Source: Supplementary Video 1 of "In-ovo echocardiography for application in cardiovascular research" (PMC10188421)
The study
The authors test whether a commercial small-animal ultrasound system can assess heart structure and function in non-anaesthetised chicken embryos inside opened eggs, between embryonic days 8 and 13.

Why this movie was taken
It appears to be one of the basic B-mode example loops. On-screen labels read "Ei5 d8" (egg 5, day 8) and 50 MHz; no treatment is indicated. Single greyscale panel, brightness = echo strength, no dye or genetic marker. The intended view is a modified five-chamber view, meant to cover both ventricles, both atria and the aorta, but no structures are labelled in the frames. Depth scale at right runs 3-9 mm. The bar below counts frames 1-100, marked 1/2X playback; the real frame interval is not given. The green trace and BPM figure are system readouts; whether they come from the embryo is not stated.

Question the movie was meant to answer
What can be seen of the embryo's heart and its motion with B-mode ultrasound at this stage?

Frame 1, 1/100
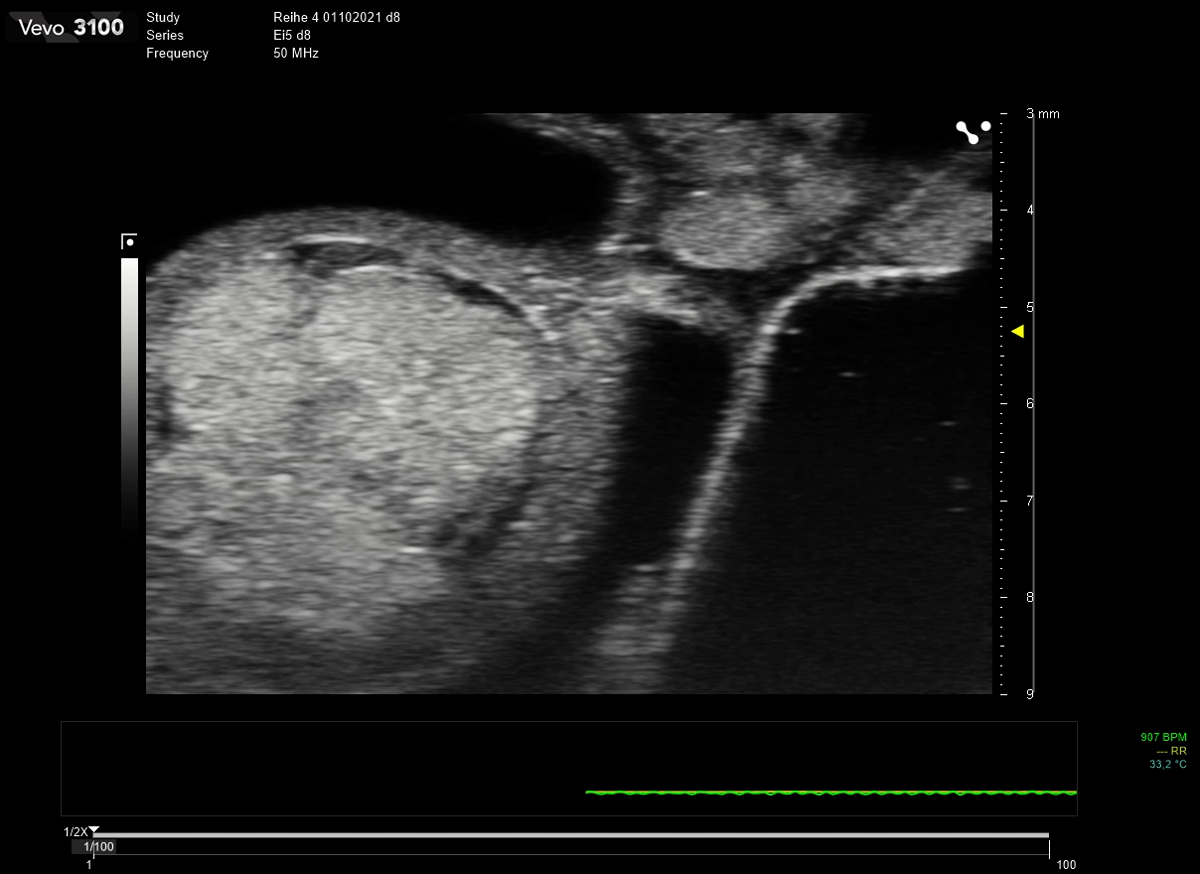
The day 8 chick heart is pumping blood both through the embryo and out to the extraembryonic vessels that handle gas exchange and take up yolk. By this stage it is known to have paired atria and ventricles, with septation and outflow tract division finishing. Normally the atria contract and fill the ventricles, which then eject into the arterial trunks. The loop asks whether echo contrast alone can reveal these chambers and their cycle in an unanaesthetised embryo.

Here the embryo's trunk bulges into echo-free fluid, probably amniotic, with a thin membrane, perhaps amnion or allantois, alongside. Beneath the body wall lies a large, strongly scattering mass that I take to be the heart. Chick red cells are nucleated and scatter strongly at 50 MHz, so the brightest regions are probably blood-filled chambers, and the duller bands between and around them myocardium or septum. The dark slivers under the body wall fit pericardial fluid, which would let the heart slide as it beats.

The bright regions look well filled, but one frame cannot fix the cardiac phase or identify each chamber. The 907 BPM readout, beside an almost flat trace, is far above the roughly 200 per minute expected at this age, so it is not a credible heart rate.

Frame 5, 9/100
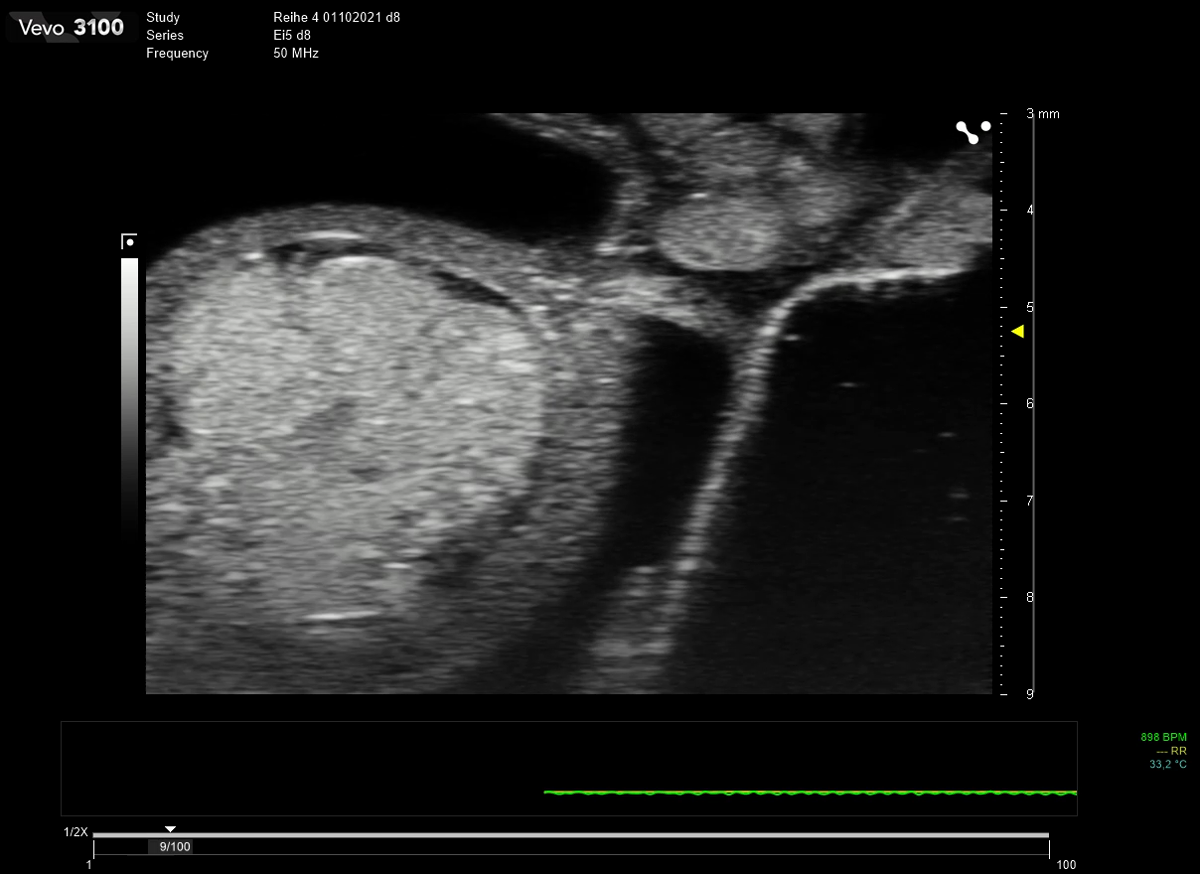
The heart is working within an almost still embryo. Its inner tissue and deep flank change shape while the neighbouring body parts and the membrane hardly shift, so the motion probably comes from contracting and relaxing myocardium rather than from the embryo moving.

At the centre, the duller tissue between the bright regions first arches, is then briefly broken by small dark clefts, and gathers into a small patch again. At day 8 this could be septal or atrioventricular cushion tissue, which is known to be remodelling into valves, displaced by pressure and flow. Tissue sliding through the imaging plane would look similar.

The echo-poor gap along the deep flank widens and then narrows as the heart's outline there becomes fuller, as if pericardial fluid were making room for the changing heart. The bright regions do not visibly empty. The late fullness would suit filling, but this stretch shows no clear ejection to set the phase against.

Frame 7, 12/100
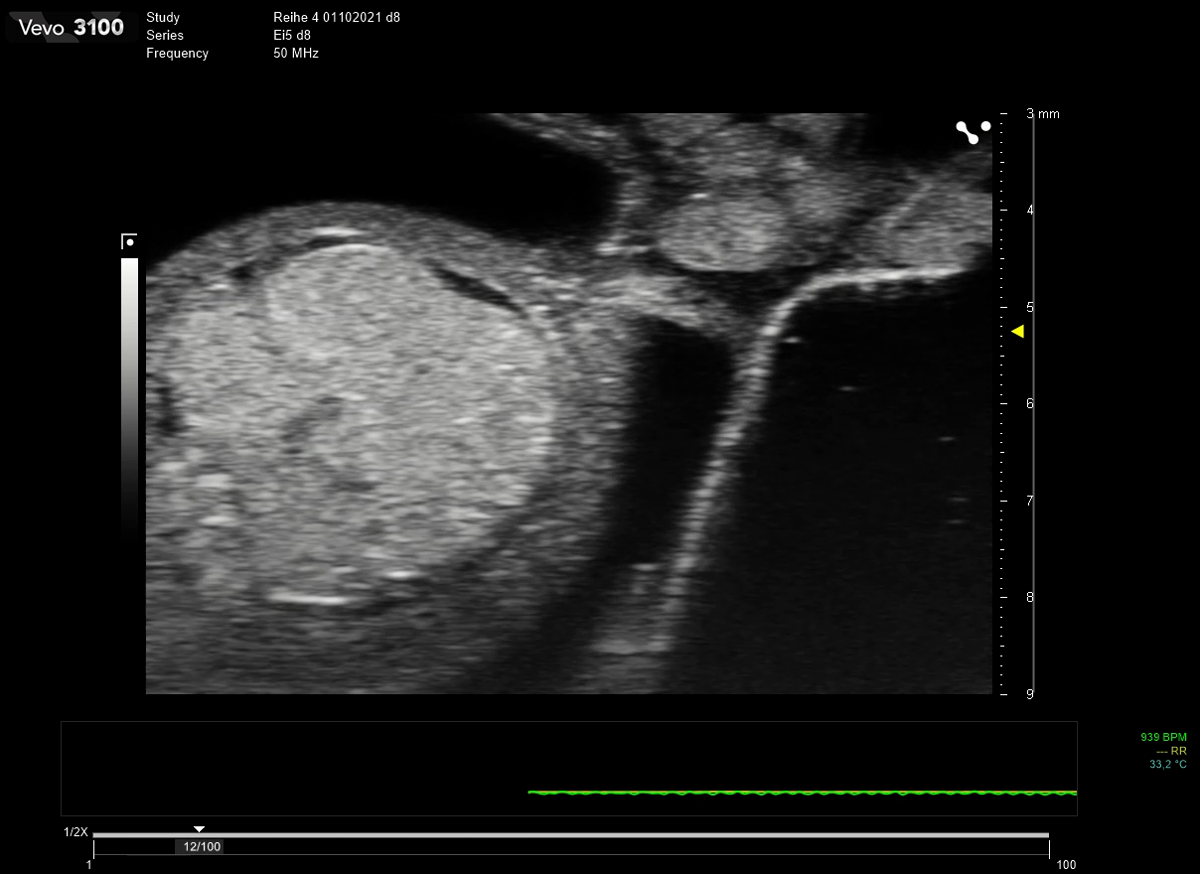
The heart now seems to be shifting volume between compartments, the first sign here of one filling as another shrinks. Just under the body wall, a blood-bright compartment swells into a rounded lobe with a distinct border. The bright area beside it draws back from the wall, leaving duller tissue, perhaps myocardium, in its place. The lower flank fills out too, its bright edge becoming smooth and convex where it had been indented, while the strong echo at the deep border moves roughly 0.2 mm toward the body wall.

These opposite changes fit chambers working out of step, such as an atrium emptying into a ventricle, but ventricular ejection with atrial filling could look similar because neither lobe is identified. A twisting heart sliding through the plane could also contribute. The body wall and membrane stay nearly still, so the heart itself is moving. The central dull patch becomes a sharper oblique band, consistent with septal or cushion tissue being shifted or reoriented, though no valve leaflet is resolved.

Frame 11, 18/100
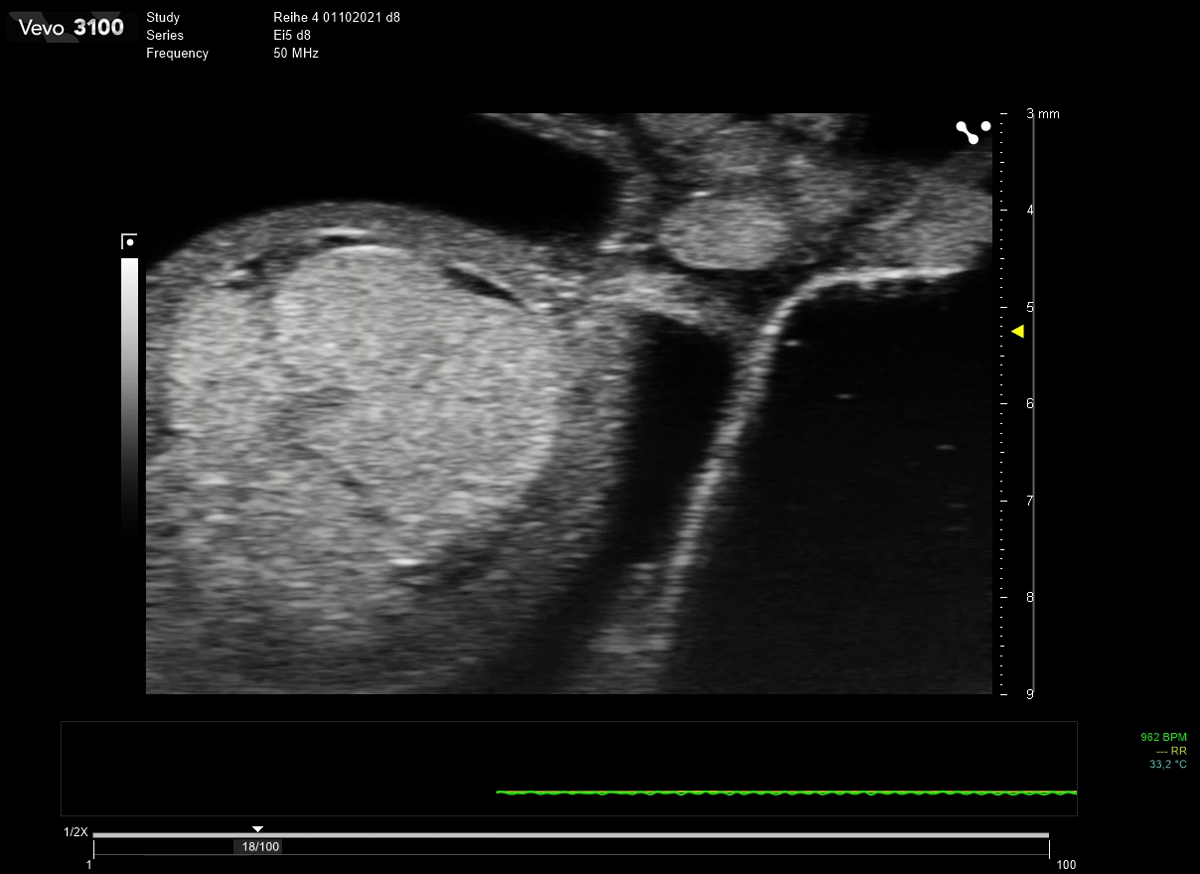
The heart's compartments are becoming more distinct, and the exchange I proposed at 12/100 does not simply continue. The blood-bright compartment that had drawn back rounds up and moves toward the body wall again, with a duller seam, probably myocardium, separating it from the superficial lobe. Yet that lobe stays full, so this stretch does not show one emptying into the other. Blood may be entering the second compartment from elsewhere, or the heart's rotation may be bringing a fuller section into the plane.

Deeper in the heart, the boundary of the largest bright region changes quickly. A thin, nearly transverse echo appears first, then an oblique dark seam running from the central dull tissue toward the deep flank, with bright contents reaching further down beside it. This could be a chamber filling as septal or atrioventricular tissue shifts, but no opening valve is resolved. The strong deep-border echo fades while body wall and membrane hold still, which supports local cardiac motion, some perhaps out of plane.

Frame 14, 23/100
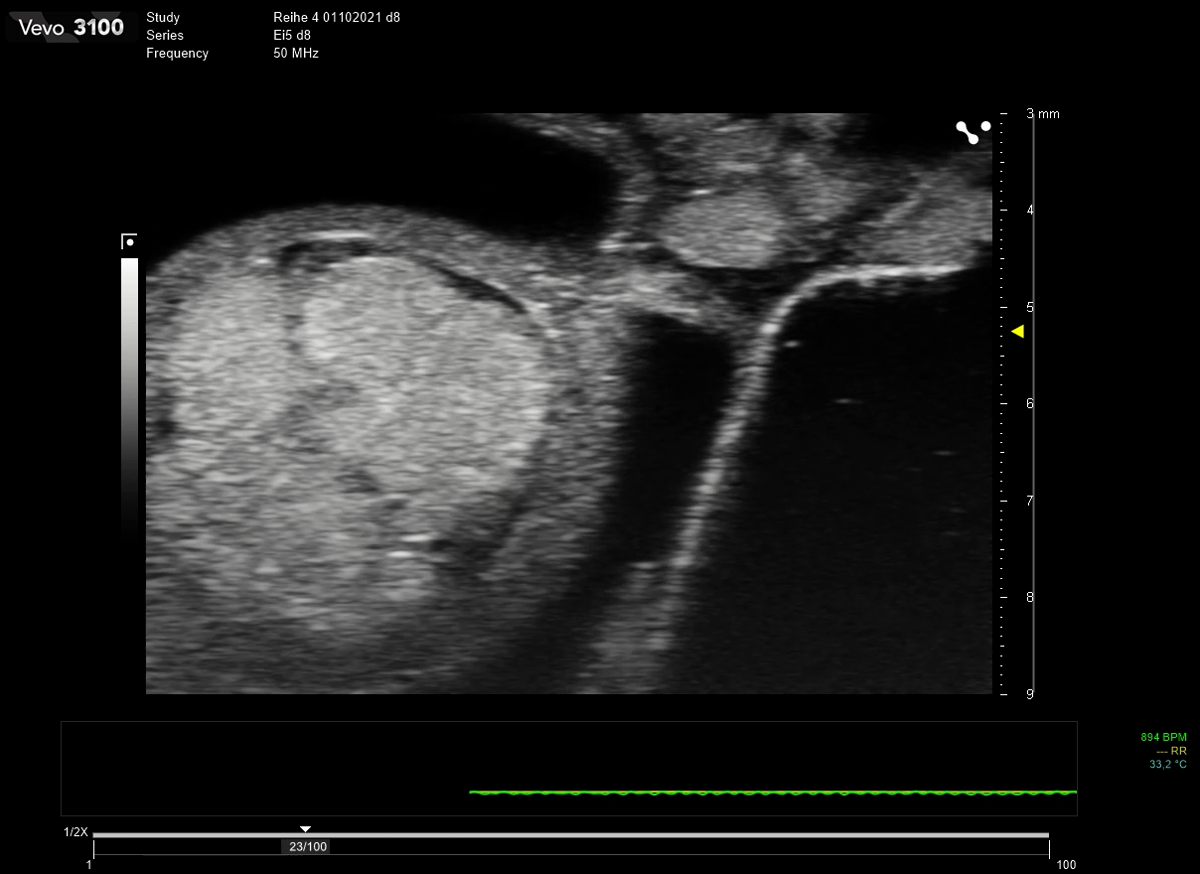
The heart now gives its clearest sign of one compartment emptying while its neighbour fills. Between 19/100 and 23/100 the largest blood-bright region, including the superficial lobe, shrinks on several sides at once. Its upper border sinks about 0.13 mm, its lower flank pulls inward, and it narrows by a few tenths of a millimetre. The adjacent compartment meanwhile broadens and rises toward the body wall, so the seam between them becomes a dark cleft. This revives the out-of-step exchange I doubted at 18/100.

The body wall over the heart sinks by only about 0.04 mm, so an echo-poor crescent opens beneath it, as expected if pericardial fluid takes the room given up. The gap along the deep flank widens too, but its weak, steady echoes are brighter than the embryo's surrounding fluid, so thickening myocardium may share that space. The paired deep-border echoes shift less than 0.1 mm toward the body wall.

Ventricular ejection during atrial filling, or atrial contraction into a ventricle, would both fit. The two compartments need not connect directly, and rotation through the plane may exaggerate the change.

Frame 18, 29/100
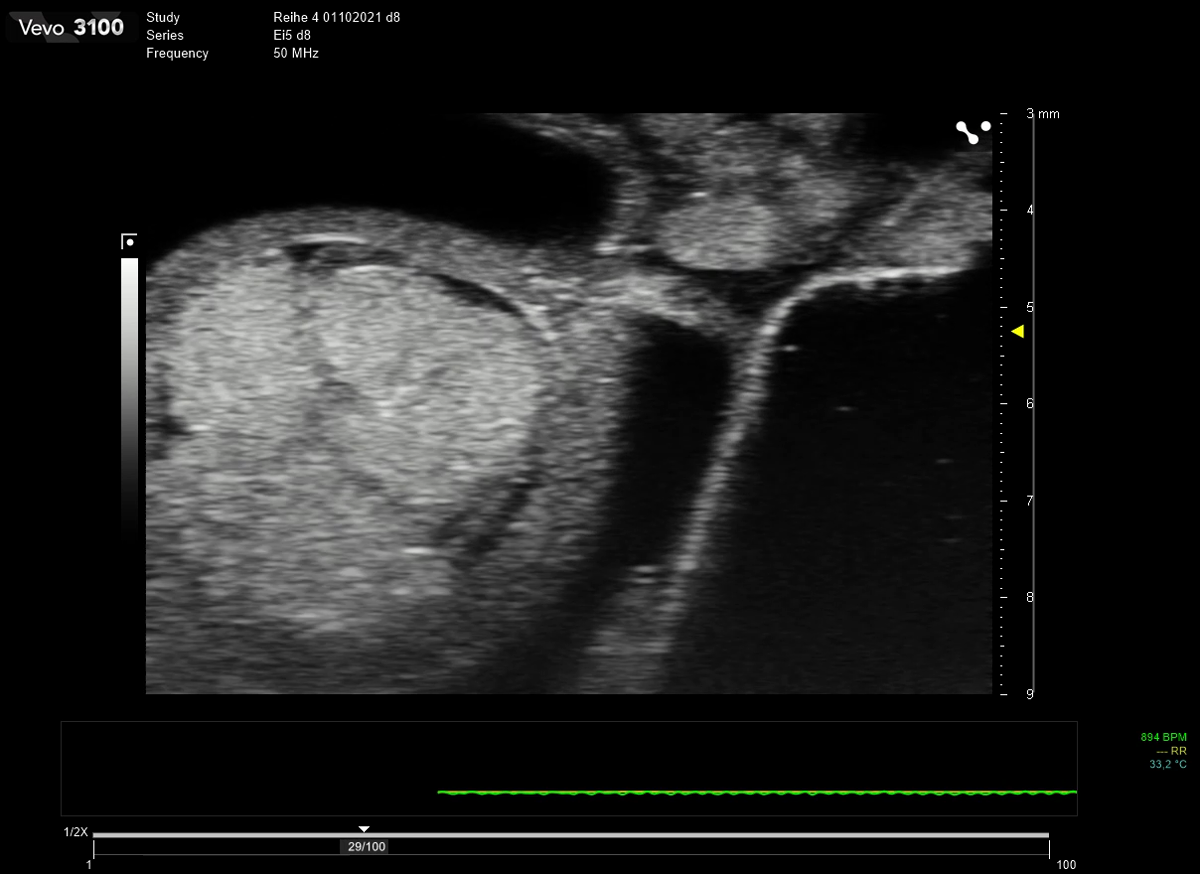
The heart is completing the same exchange. The largest blood-bright compartment loses roughly another 0.2 mm of width by about 27/100, then stops shrinking. Its upper border sinks about 0.06 mm, most of it shared with the body wall, which settles too, and its lower flank tapers. The neighbour broadens toward it, carrying the seam along.

Within the shrinking region, a curved line of small strong echoes now marks the floor of the superficial lobe, rising from the central dull tissue. It keeps its pattern better than the blood-like speckle on either side, so it is probably tissue. The lobe and the larger cavity beneath it may be two chambers that contract together, with a septum between them, though the line is thin and broken.

Along the deep flank, two dark lines with a duller strip between them suggest a thickened wall beside pericardial fluid. Deeper in the heart, small dark clefts give way to more even, blood-like speckle, bounded by an oblique dull band running from the central tissue. Blood may be filling a deeper chamber.

Late ventricular ejection with atrial filling is a reasonable guess, but atrial emptying remains possible. The dark cleft noted at 23/100 softens into a dull seam.

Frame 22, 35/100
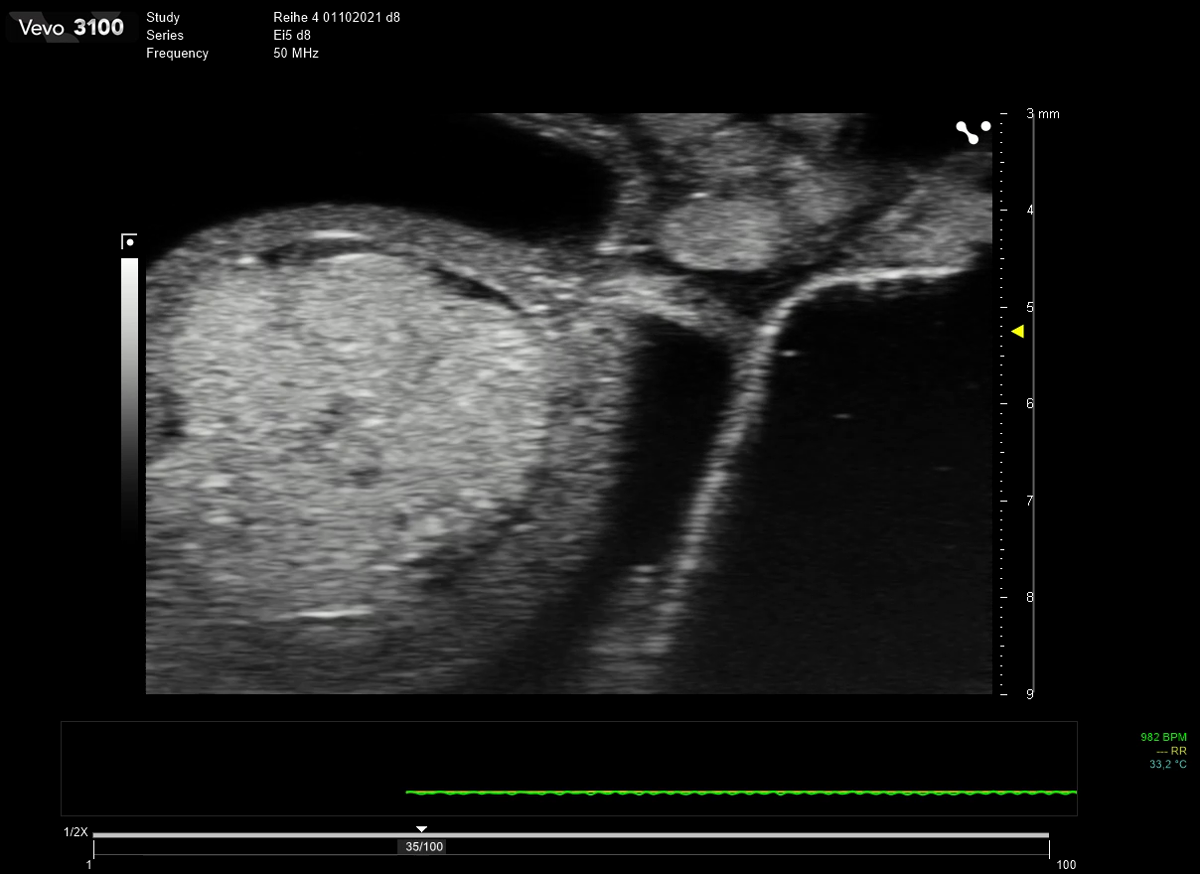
The heart has turned from emptying toward refilling. The largest blood-bright compartment, which shrank through 29/100, broadens again: its upper border rises roughly 0.1 mm toward the body wall, and its deep flank fills out to a convex edge as the echo-poor gap beside it narrows. This fits relaxing myocardium letting blood in while pericardial fluid is displaced. The neighbour stays bright and does not visibly empty, so the frames do not show where the blood comes from. Atrial or ventricular filling both remain possible.

The oblique dull band under the large compartment disappears, and the seam with its neighbour fades, so neither behaves as a fixed septum in this plane. They could be mobile cushion or atrioventricular tissue, or walls rotating out of view.

The central tissue forms an arch, then breaks into small dark clefts, as it did before 9/100. With the emptying between, this suggests a new beat after very roughly 25-30 clock frames, though one recurrence is weak evidence.

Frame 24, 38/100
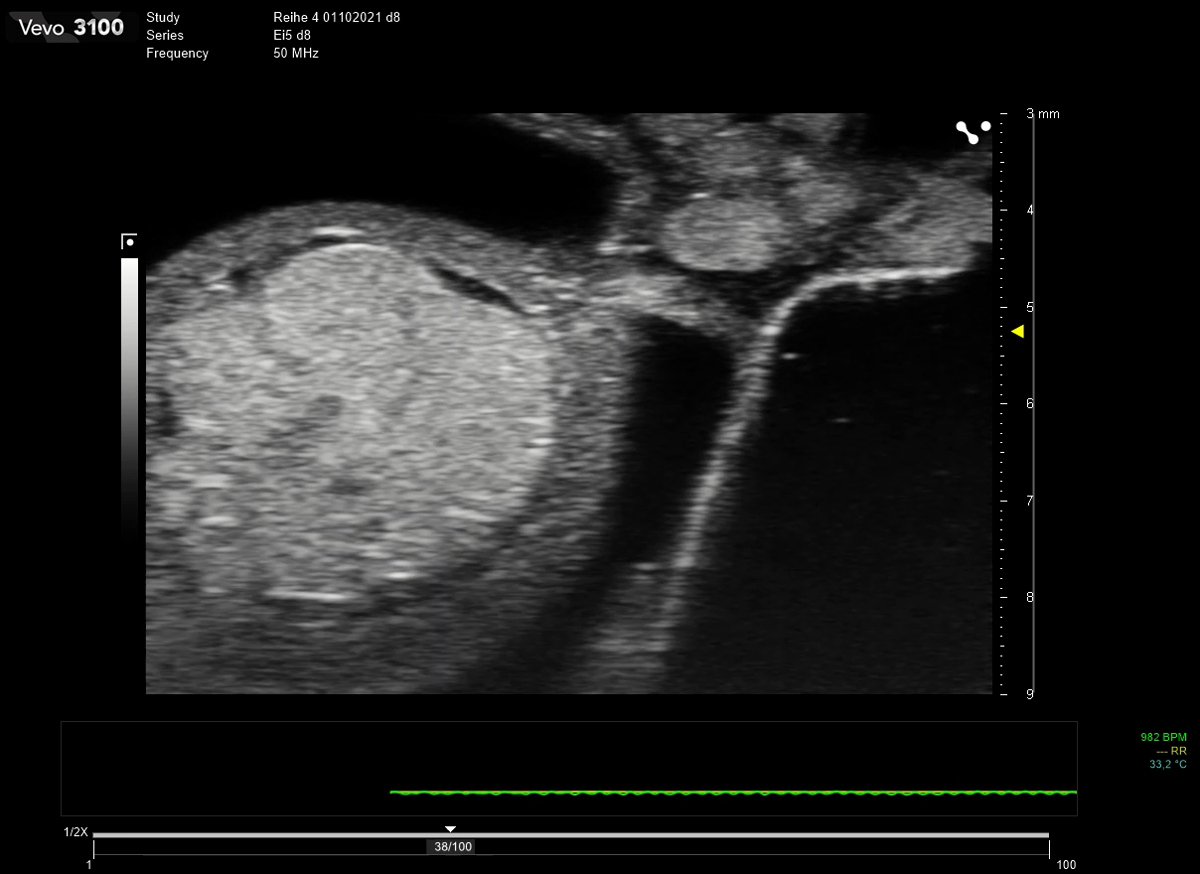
The heart now repeats an exchange seen earlier: one compartment gives up volume quickly while the largest one finishes filling. The neighbour, which stayed full through 35/100, draws back from the body wall by roughly 0.2-0.3 mm, leaving duller tissue, probably myocardium. Meanwhile the superficial lobe rounds up beneath the wall, and the large compartment's lower flank becomes smooth and convex. Most of this happens by 37/100. The deep-border echo shifts nearly 0.2 mm toward the body wall, which itself holds still.

The same changes appeared between 9/100 and 12/100, so the cycle of about 26 clock frames suggested at 35/100 is now better supported.

The large compartment began filling before the neighbour shrank. That order fits a relaxing ventricle topped up by atrial contraction, with the emptying at 19-29/100 then being ejection. I now lean toward neighbour as atrium and large compartment as ventricle, but no connecting valve is resolved and rotation through the plane could mimic part of the exchange.

